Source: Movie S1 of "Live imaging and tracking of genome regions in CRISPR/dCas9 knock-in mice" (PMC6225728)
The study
The authors made knock-in mice that express dCas9-EGFP, a cutting-dead Cas9 fused to a green fluorescent protein, in many tissues. Adding a guide RNA is meant to direct it to a chosen DNA sequence, so that this sequence can be followed in a living animal.

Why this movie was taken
It is part of the basic description of telomere imaging in the liver. A telomere guide RNA vector was put into hepatocytes by hydrodynamic tail vein injection; for live imaging, 48 hours later the mouse was anaesthetised and a liver lobe exposed. Green is dCas9-EGFP, targeted to telomeres; unbound protein can also give green background. Single panel, spinning disk confocal, 100x oil objective. The methods give one fixed layer at four frames per second for 120 s; the movie has no printed clock. The scale bar reads 5.00, presumably µm (the unit is garbled). It is not stated whether this movie was corrected for drift.

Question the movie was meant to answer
Can telomeres be seen and followed over time in hepatocytes of a live mouse, and how do they move?

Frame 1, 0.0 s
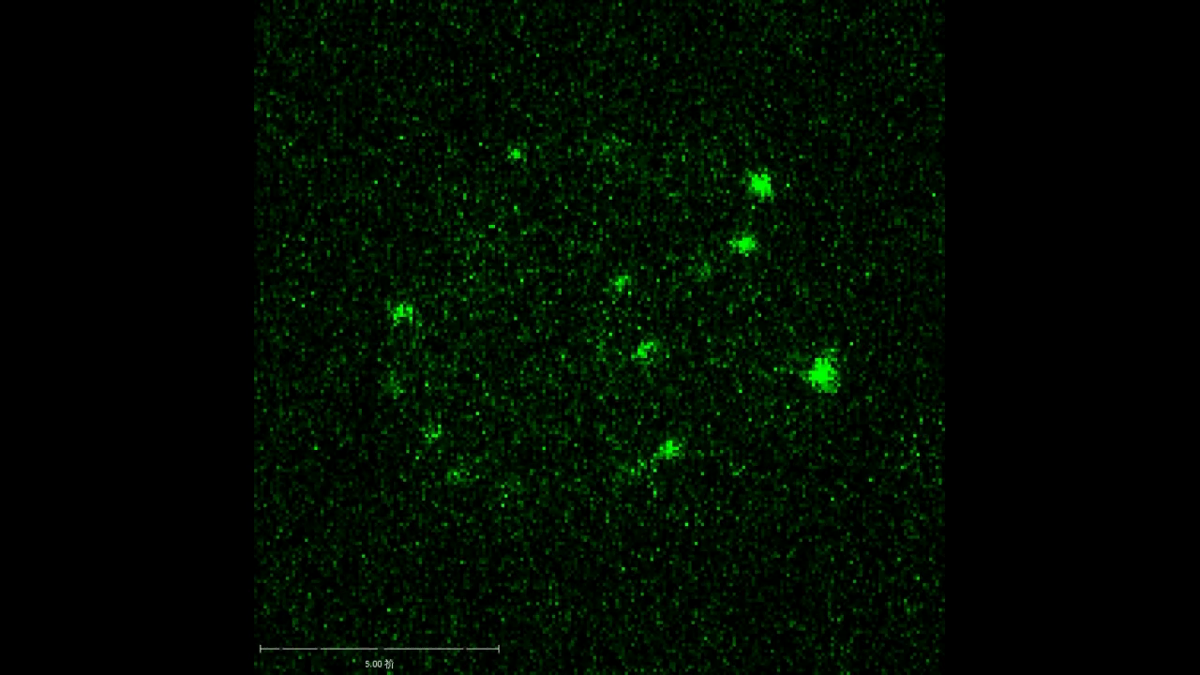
The foci are probably telomeres inside one hepatocyte nucleus, marked by dCas9-EGFP that a guide RNA has directed to the TTAGGG repeats. Mouse telomeres run to tens of kilobases, so many dCas9-EGFP molecules can line up on one chromosome end and outshine the unbound pool. Shelterin proteins normally cap these ends, and each end is tethered to its own long chromatin fibre. In human cancer cells, interphase telomeres make a constrained, non-directional walk instead of diffusing freely [PMC2585561]. Hepatocytes are mostly non-dividing and often polyploid, so large-scale chromosome rearrangement is unlikely within two minutes. The experiment asks how these ends move in a living liver, where breathing can shift unrestrained tissue by about a millimetre every 1 to 2 s [PMC3313950].

About a dozen foci of unequal strength are distributed over roughly 9 by 7 µm, a plausible hepatocyte nucleus, although no envelope or DNA marker confirms its edge. A diploid mouse cell has 80 chromosome ends before replication, so this layer samples only some of them. The largest focus, at the nuclear side, is about 0.5 µm wide at half its peak, against 0.4 µm for the compact bright end above it; it could be a long telomere, several clustered ends, or a nonspecific dCas9-EGFP accumulation. Fainter ones may carry less label or lie partly out of focus. A weak haze among the foci probably includes unbound protein. One frame cannot yet reveal motion.

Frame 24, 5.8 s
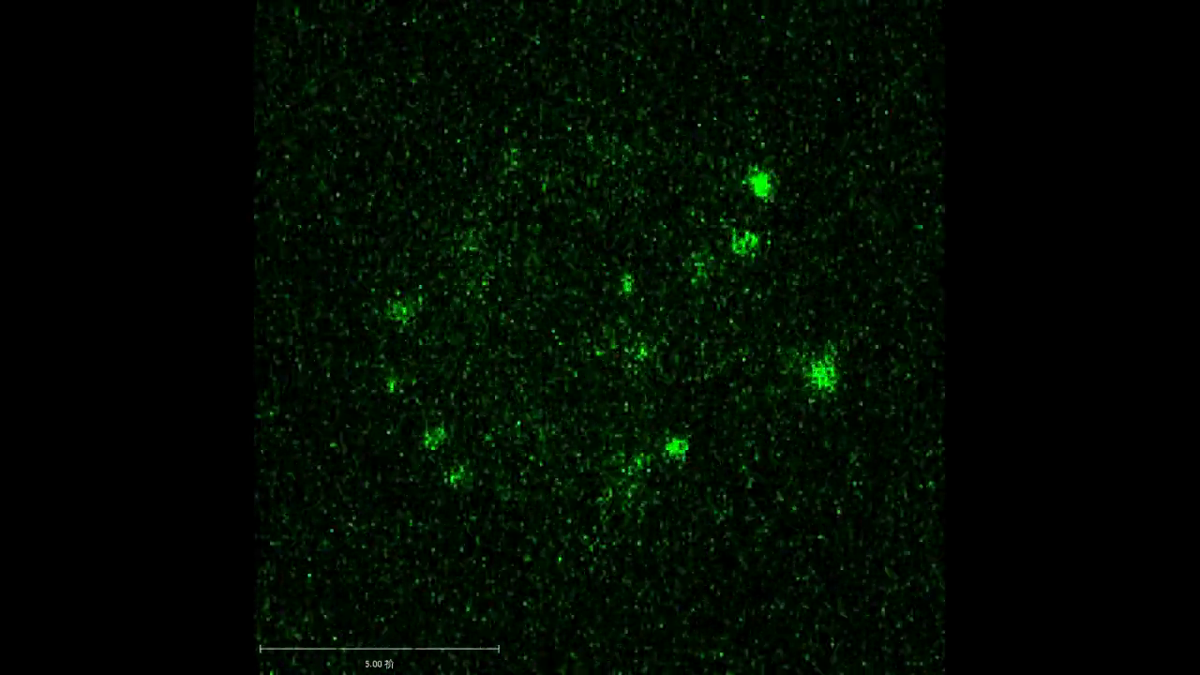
The labelled chromosome ends stay in their territories, as expected for telomeres tethered to long chromatin fibres, while the nucleus probably begins to shift in depth. Over almost 6 s the foci keep the same arrangement and the nucleus shows no net sideways shift, so breathing and blood flow displaced it little, or the movie was corrected. The upper central end and the lower-edge end each move by no more than about 0.1 µm relative to their neighbours, a local jiggle at most.

Brightness changes more than position. The lower central telomere is clear until about 4 s and then loses roughly a third of its signal. The nearer of the two ends just below the strongest upper telomere, an end on the far side of the nucleus and, less so, the large focus also dim, while the dim neighbour of the lower-edge telomere becomes clearer. Bleaching alone cannot brighten one end while others dim, so a small movement of the whole nucleus through the thin optical layer is likelier than dCas9-EGFP unbinding at several sites at once.

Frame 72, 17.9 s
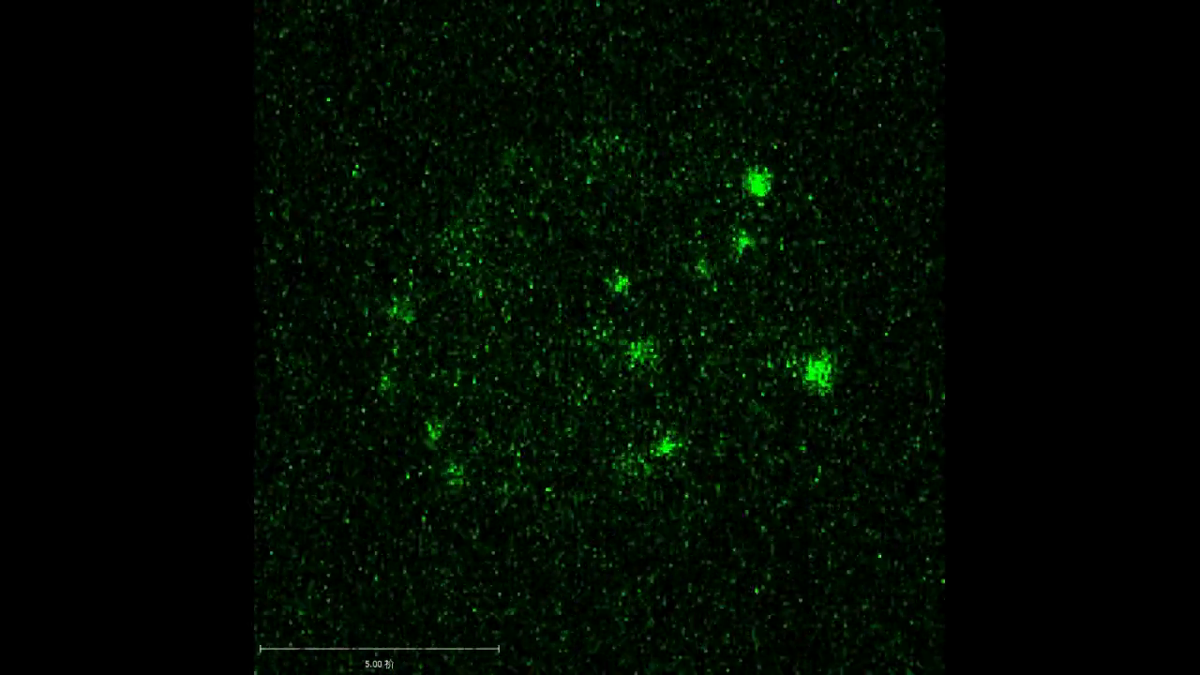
The chromosome ends still jiggle within small territories instead of travelling, as expected for loci held by their own chromatin. After another 12 s the foci keep their arrangement, and the nucleus has drifted sideways by only about 0.05 µm. Against that drift, the telomere at the lower edge stays within about 0.1 µm, with its clearest step, about 0.1 µm, between 16.5 and 17.6 s; the central ends move less. Steps that differ between ends are hard to explain by breathing or blood flow, which should carry all ends together, but at this size they are only a few times the error of the fit.

The weakened lower central telomere recovers nearly all its signal by about 10.5 s. The nearer end of the pair below the strongest telomere and an end on the far side of the nucleus recover with it, while the pair's partner and the lower-edge telomere's neighbour dim. Simultaneous, opposite and reversible changes favour a small back-and-forth movement of the nucleus in depth over bleaching or over dCas9-EGFP loss and rebinding at separate sites.

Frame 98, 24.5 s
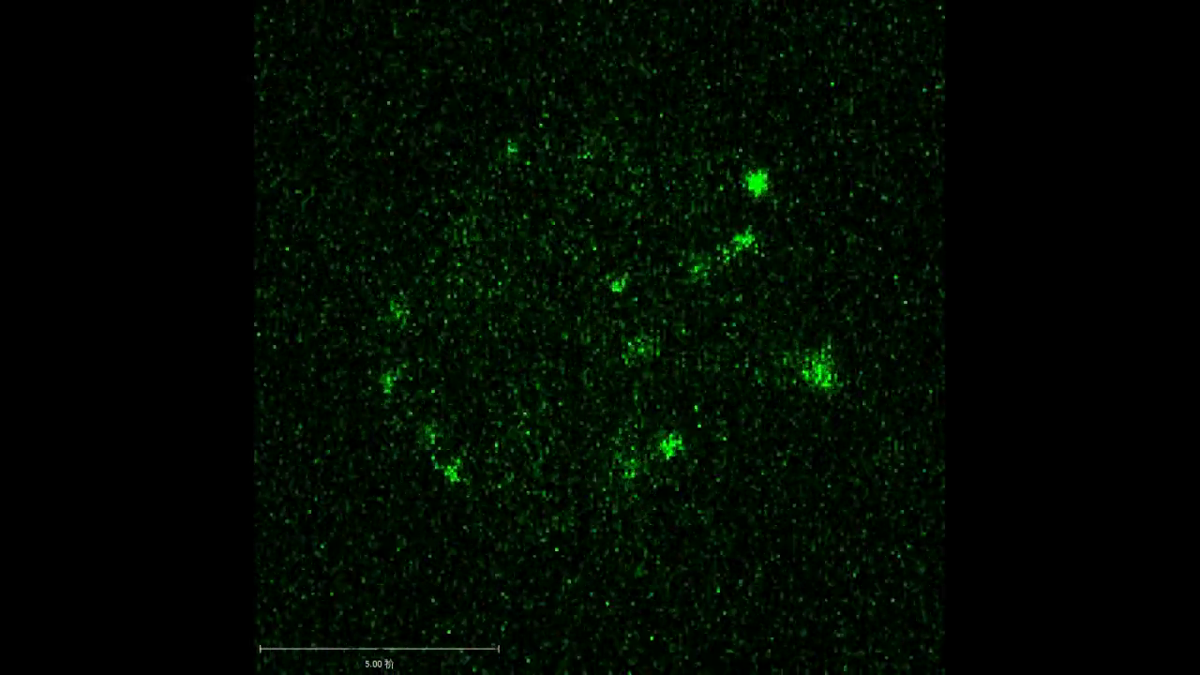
The chromosome ends remain confined, but they continue to pass through the optical layer. Over another 6.6 s the strongest upper telomere stays within about 0.05 µm of its place, so the nucleus as a whole barely moved sideways. Two neighbouring ends below it, roughly 1 µm apart, neither merge nor separate, as expected if each is restrained by its own chromatin fibre. The telomere at the lower edge moves gradually by about 0.1 µm relative to the others, a small local displacement.

The lower central telomere weakens from about 20 s and has lost about a third of its signal by the close. The large focus, the nearer end of the upper pair and one end on the far side of the nucleus dim over the same seconds, while the pair's partner and the lowest of the far-side ends brighten a little. These opposite changes argue against uniform bleaching and fit a slow shift of the nucleus in depth. The strongest foci persist, so enough dCas9-EGFP stays at these sites for continued tracking.

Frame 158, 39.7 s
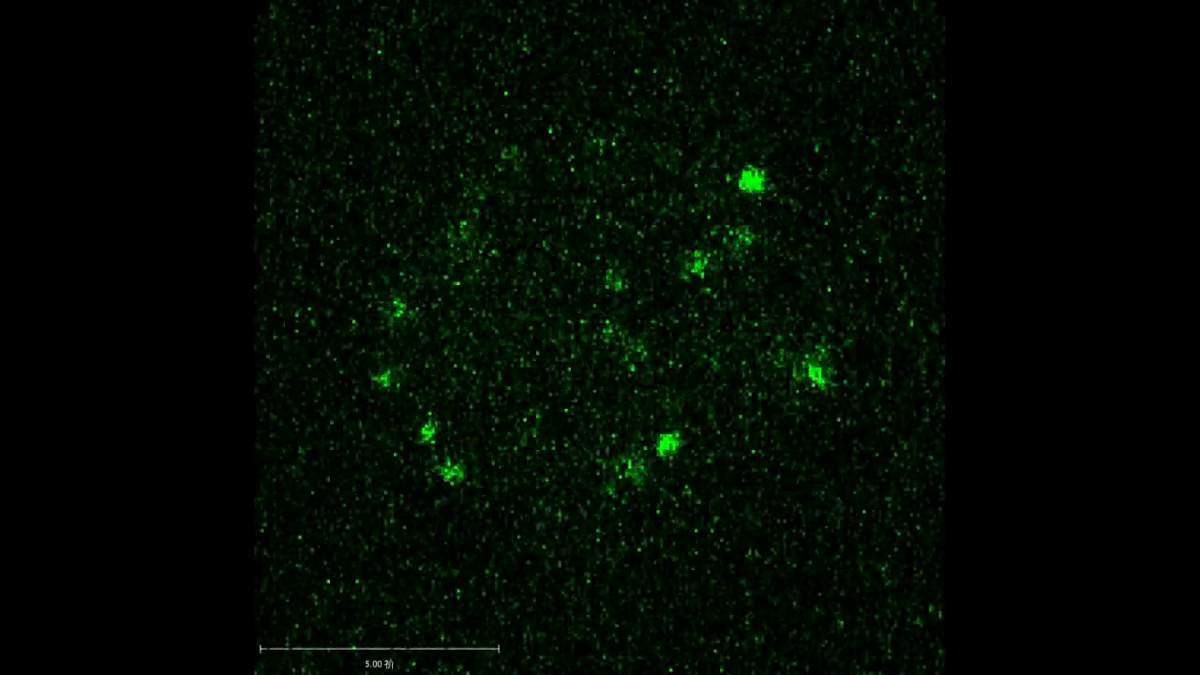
The telomere at the lower edge now moves clearly on its own. Relative to the other ends it shifts away from its dim neighbour until about 27 s, then swings back toward it by about 0.2 µm by 34.7 s, and partly returns by 37 s. Their spacing goes from about 1.0 to 0.77 and back to 0.93 µm without merging, while the neighbour and the strongest upper telomere hardly leave the shared path. Drift of the whole nucleus cannot change that spacing, so this is probably local chromatin motion, restrained by the end's own fibre.

In the pair below the strongest telomere, the nearer end fades from about 29 s while its partner becomes clearer from about 31 s, with their spacing still about 1.1 µm. The lower central telomere and the large focus dim too, and the lowest far-side end brightens. Bleaching cannot brighten a focus, and ends at different depths would respond in opposite ways to one small axial shift of the nucleus. The lower central telomere is hard to see in single moments but never reaches the level of the unbound haze.

Within the large focus, weaker components persist beside the dimming main one, which suggests several neighbouring ends. Sideways, the rest drift together by about 0.05 µm.

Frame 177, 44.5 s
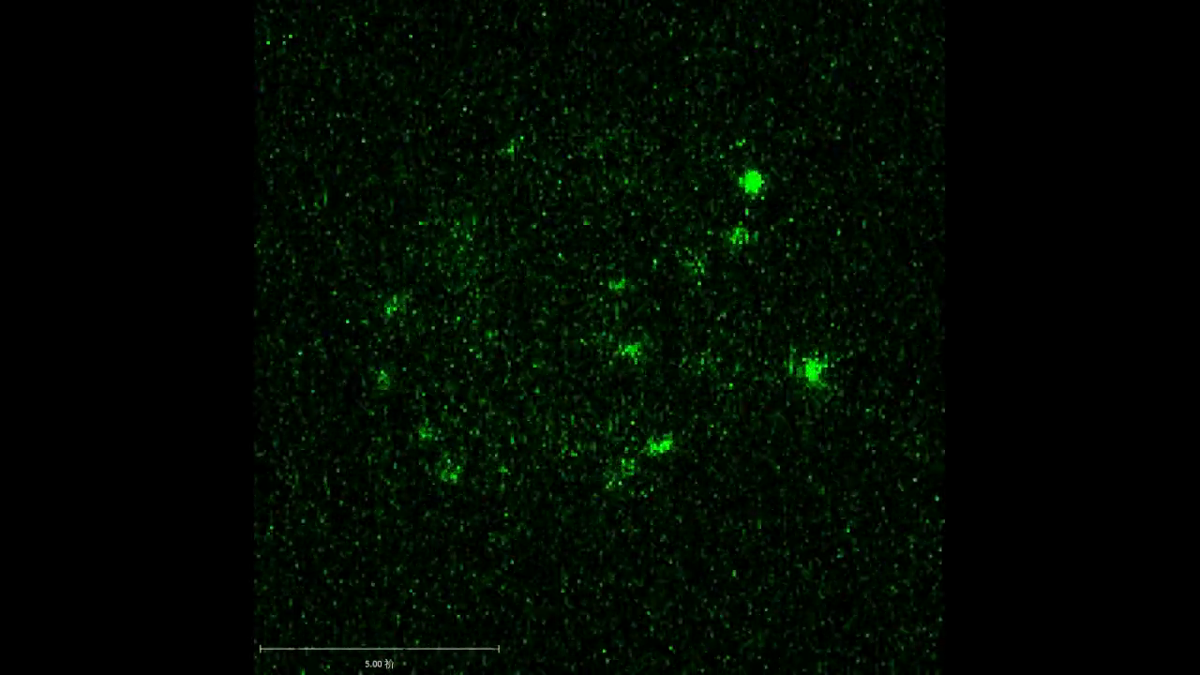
The telomeres stay confined, and much of their recent fading proves reversible. The lower central end, weak at 39.7 s, regains contrast from about 40 s and reaches nearly twice its lowest signal by 44.5 s, so bleaching had not destroyed its label. In the pair below the strongest telomere, the nearer end regains contrast as its partner weakens, reversing the last interval's trend at an unchanged spacing of about 1.1 µm. The large focus and the uppermost far-side end recover as well, while the lowest far-side end and the lower-edge telomere's neighbour dim. A shared shift of the nucleus in depth explains all of these together better than dCas9-EGFP turnover at separate sites: ends on either side of the layer would respond in opposite ways.

The clearest sideways motion is again at the lower edge, where the bright telomere moves about 0.1 µm toward its dim neighbour between 41.8 and 43.8 s, while the strongest upper end stays within about 0.02 µm of the shared path. That difference again suggests local chromatin motion.

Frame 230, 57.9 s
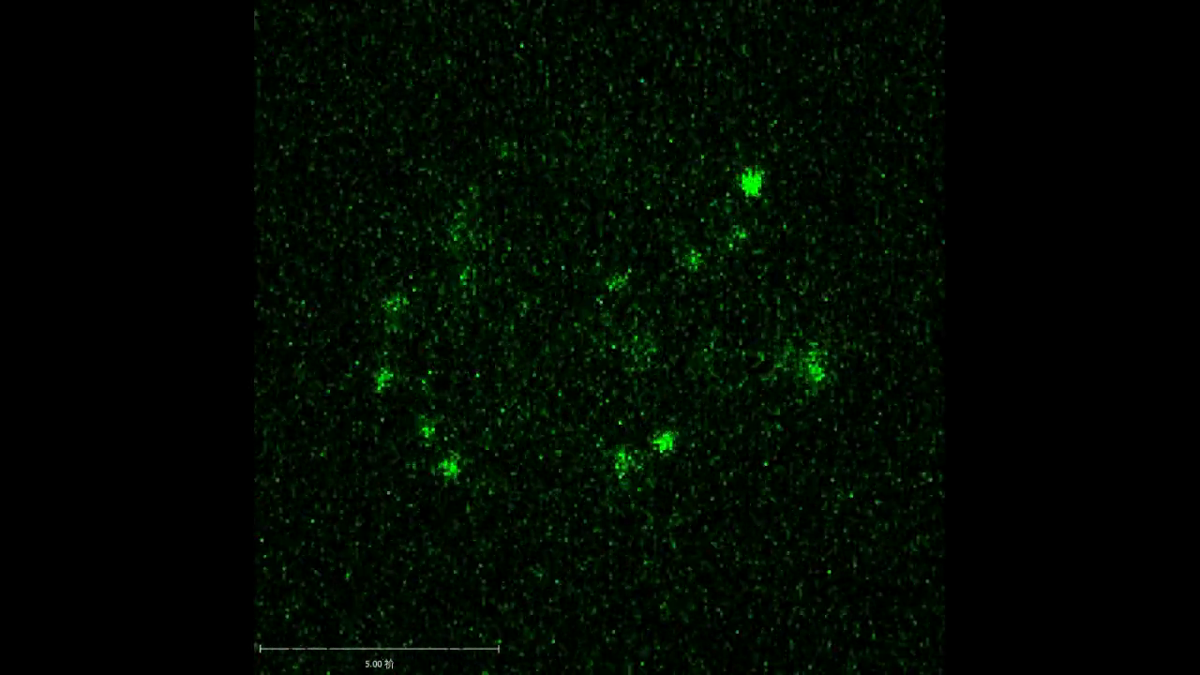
The chromosome ends remain confined near the midpoint of the recording, and focus again explains most of the change. The lower central telomere holds its signal until about 54 s and then weakens by about a quarter, without disappearing. The main part of the large focus and the nearer end of the pair below the strongest telomere dim too, while the pair's partner, the lower-edge telomere's neighbour and two ends on the opposite, lower side of the nucleus become clearer. A slight shared shift or tilt of the nucleus in depth could produce this pattern, although independent chromatin motion remains possible, and uniform bleaching does not fit. Both ends of the pair are clear near 53 s, before the shift favours the partner, and they stay about 1.1 µm apart.

Sideways, the ends move the same way by about 0.03 to 0.07 µm, which looks like slow drift of the nucleus. The lower-edge telomere is quieter than before, staying within about 0.1 µm of the others' path and 0.8 to 0.9 µm from its neighbour, so its local motion is intermittent.

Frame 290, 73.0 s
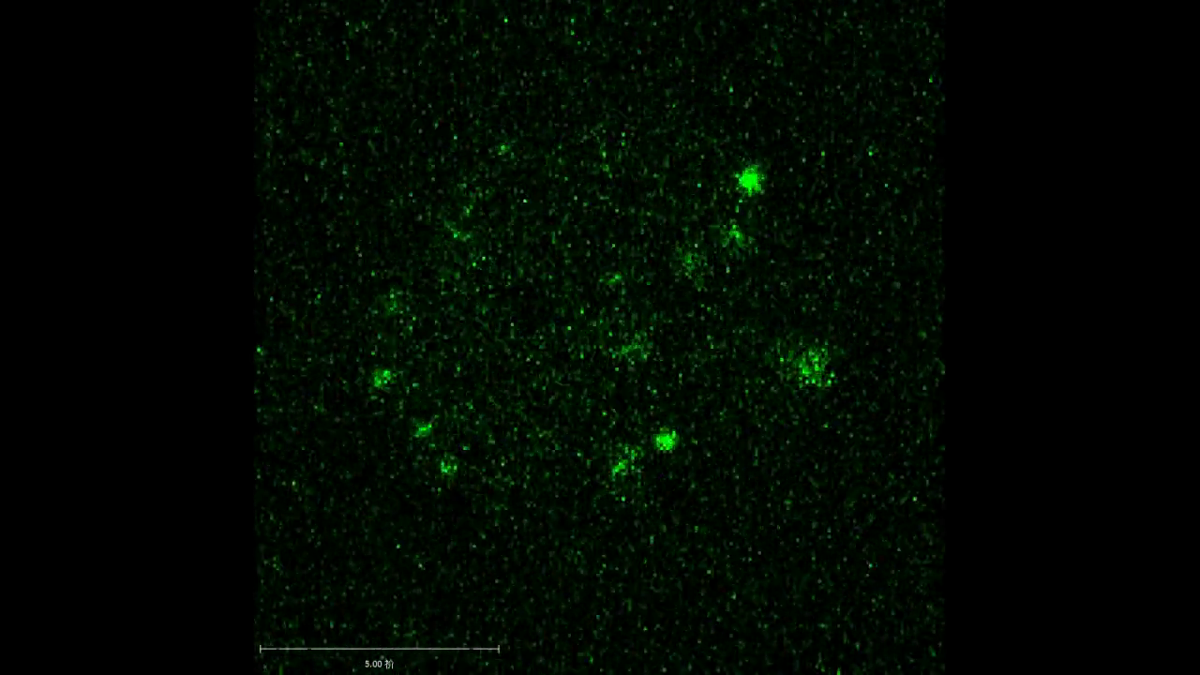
The nucleus probably makes its largest excursion in depth since the start and then partly returns. Around 64 s the lower-edge telomere's dim neighbour, the lowest end on the far side and the partner in the pair below the strongest telomere all reach their brightest so far, while the pair's nearer end, the lower central end and the uppermost far-side end are near their dimmest. By 73 s both sets have moved back toward their earlier levels. One reversible axial shift, with ends on either side of the layer, explains this more simply than dCas9-EGFP loss and rebinding at many separate sites.

Sideways, the chromosome ends remain confined. The lower-edge telomere and its neighbour stay 0.85 to 0.9 µm apart until about 69 s, even while the axial shift peaks; then the bright end moves about 0.1 µm away, to roughly 1.0 µm by 73 s. The neighbour hardly moves, so this is probably local motion of one tethered end. The pair stays about 1.1 to 1.2 µm apart, and the rest of the nucleus drifts only slightly.

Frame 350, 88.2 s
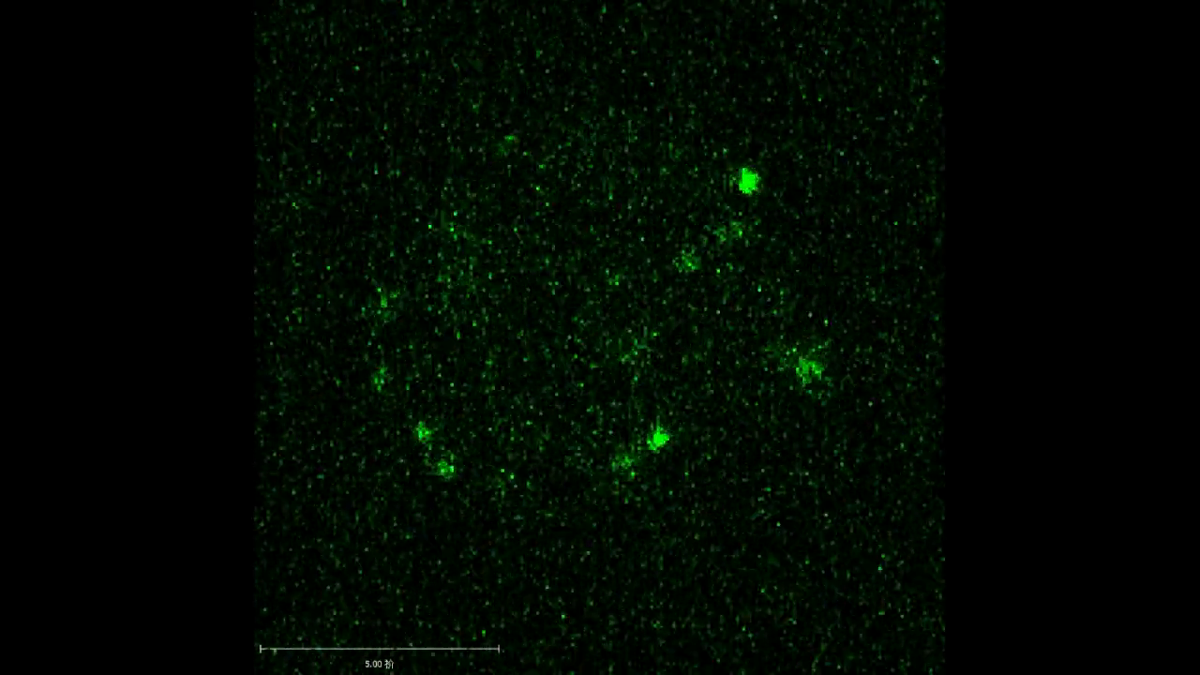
The lower-edge telomere makes its widest swing yet, which strengthens the picture of a chromosome end moving back and forth while held by its chromatin fibre. It lies about 1.05 µm from its dim neighbour at 75 s, comes back to about 0.95 µm by 82 s, and takes a further step of about 0.1 µm near 85 s, ending near 0.85 µm without merging. The bright telomere accounts for nearly all of this, moving by about 0.2 µm relative to the other ends. The strongest upper telomere shifts only about 0.05 µm, so drift of the whole nucleus cannot explain it; local chromatin motion or slight nuclear deformation could.

The upper central telomere flickers but keeps a fairly steady signal when successive moments are compared, so its faintness at 88.2 s is not a real loss. It is weaker than early in the recording, and the unbound haze has dimmed as well, so mild bleaching is probable. In the pair below the strongest telomere, both ends keep intermediate signals, still about 1.1 µm apart, and the nucleus shows no large shift in depth.

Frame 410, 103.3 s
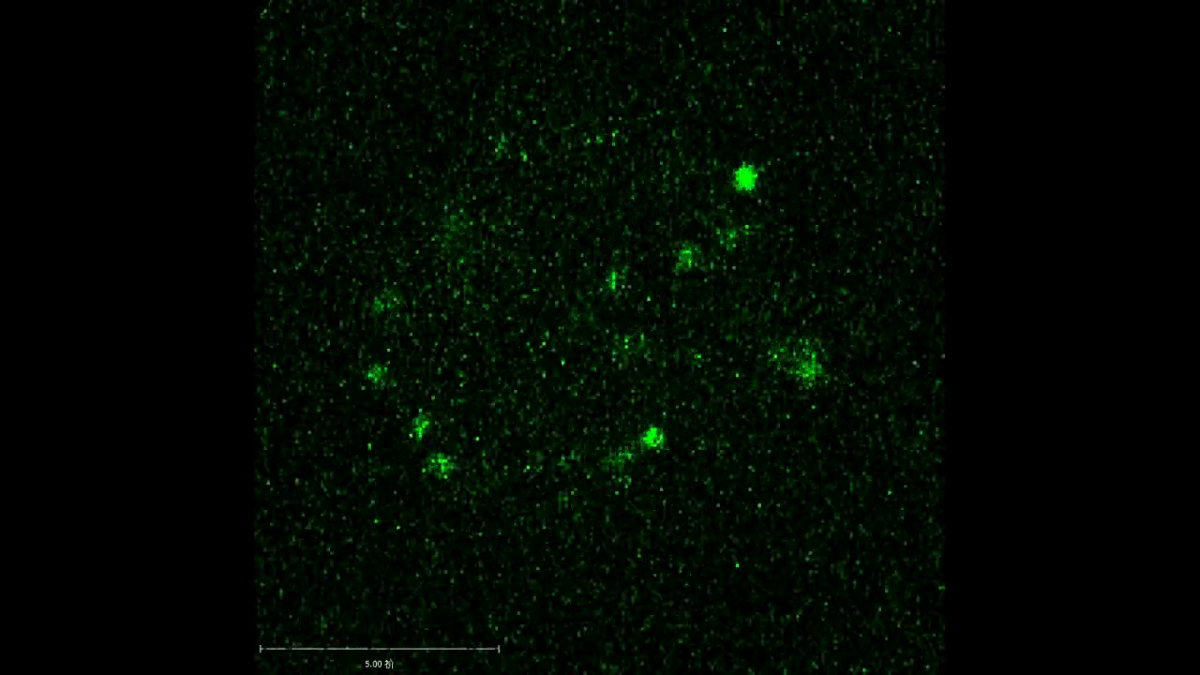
The lower-edge telomere makes the clearest local movement of the recording. Between about 94 and 99.4 s it moves roughly 0.2 µm toward its dim neighbour, until their blurred outlines touch about 0.65 to 0.7 µm apart. By 102.4 s it has partly moved back, to about 0.8 µm, and the two are distinct, which suggests a passing approach between separately tethered ends rather than a lasting association. The strongest telomere and the neighbour barely leave the shared path during that step, so nuclear drift alone cannot explain it. Most other ends shift together by only about 0.05 µm, probably slight nuclear drift.

The upper central telomere is distinct at some moments, such as 103.3 s, and faint at others, but its average signal does not change over this interval; grainy single moments, rather than loss and return of label, explain the difference. In the pair below the strongest telomere, the partner brightens slightly while the nearer end dims, and the main part of the large focus weakens, again as a small shift of the nucleus in depth would produce.

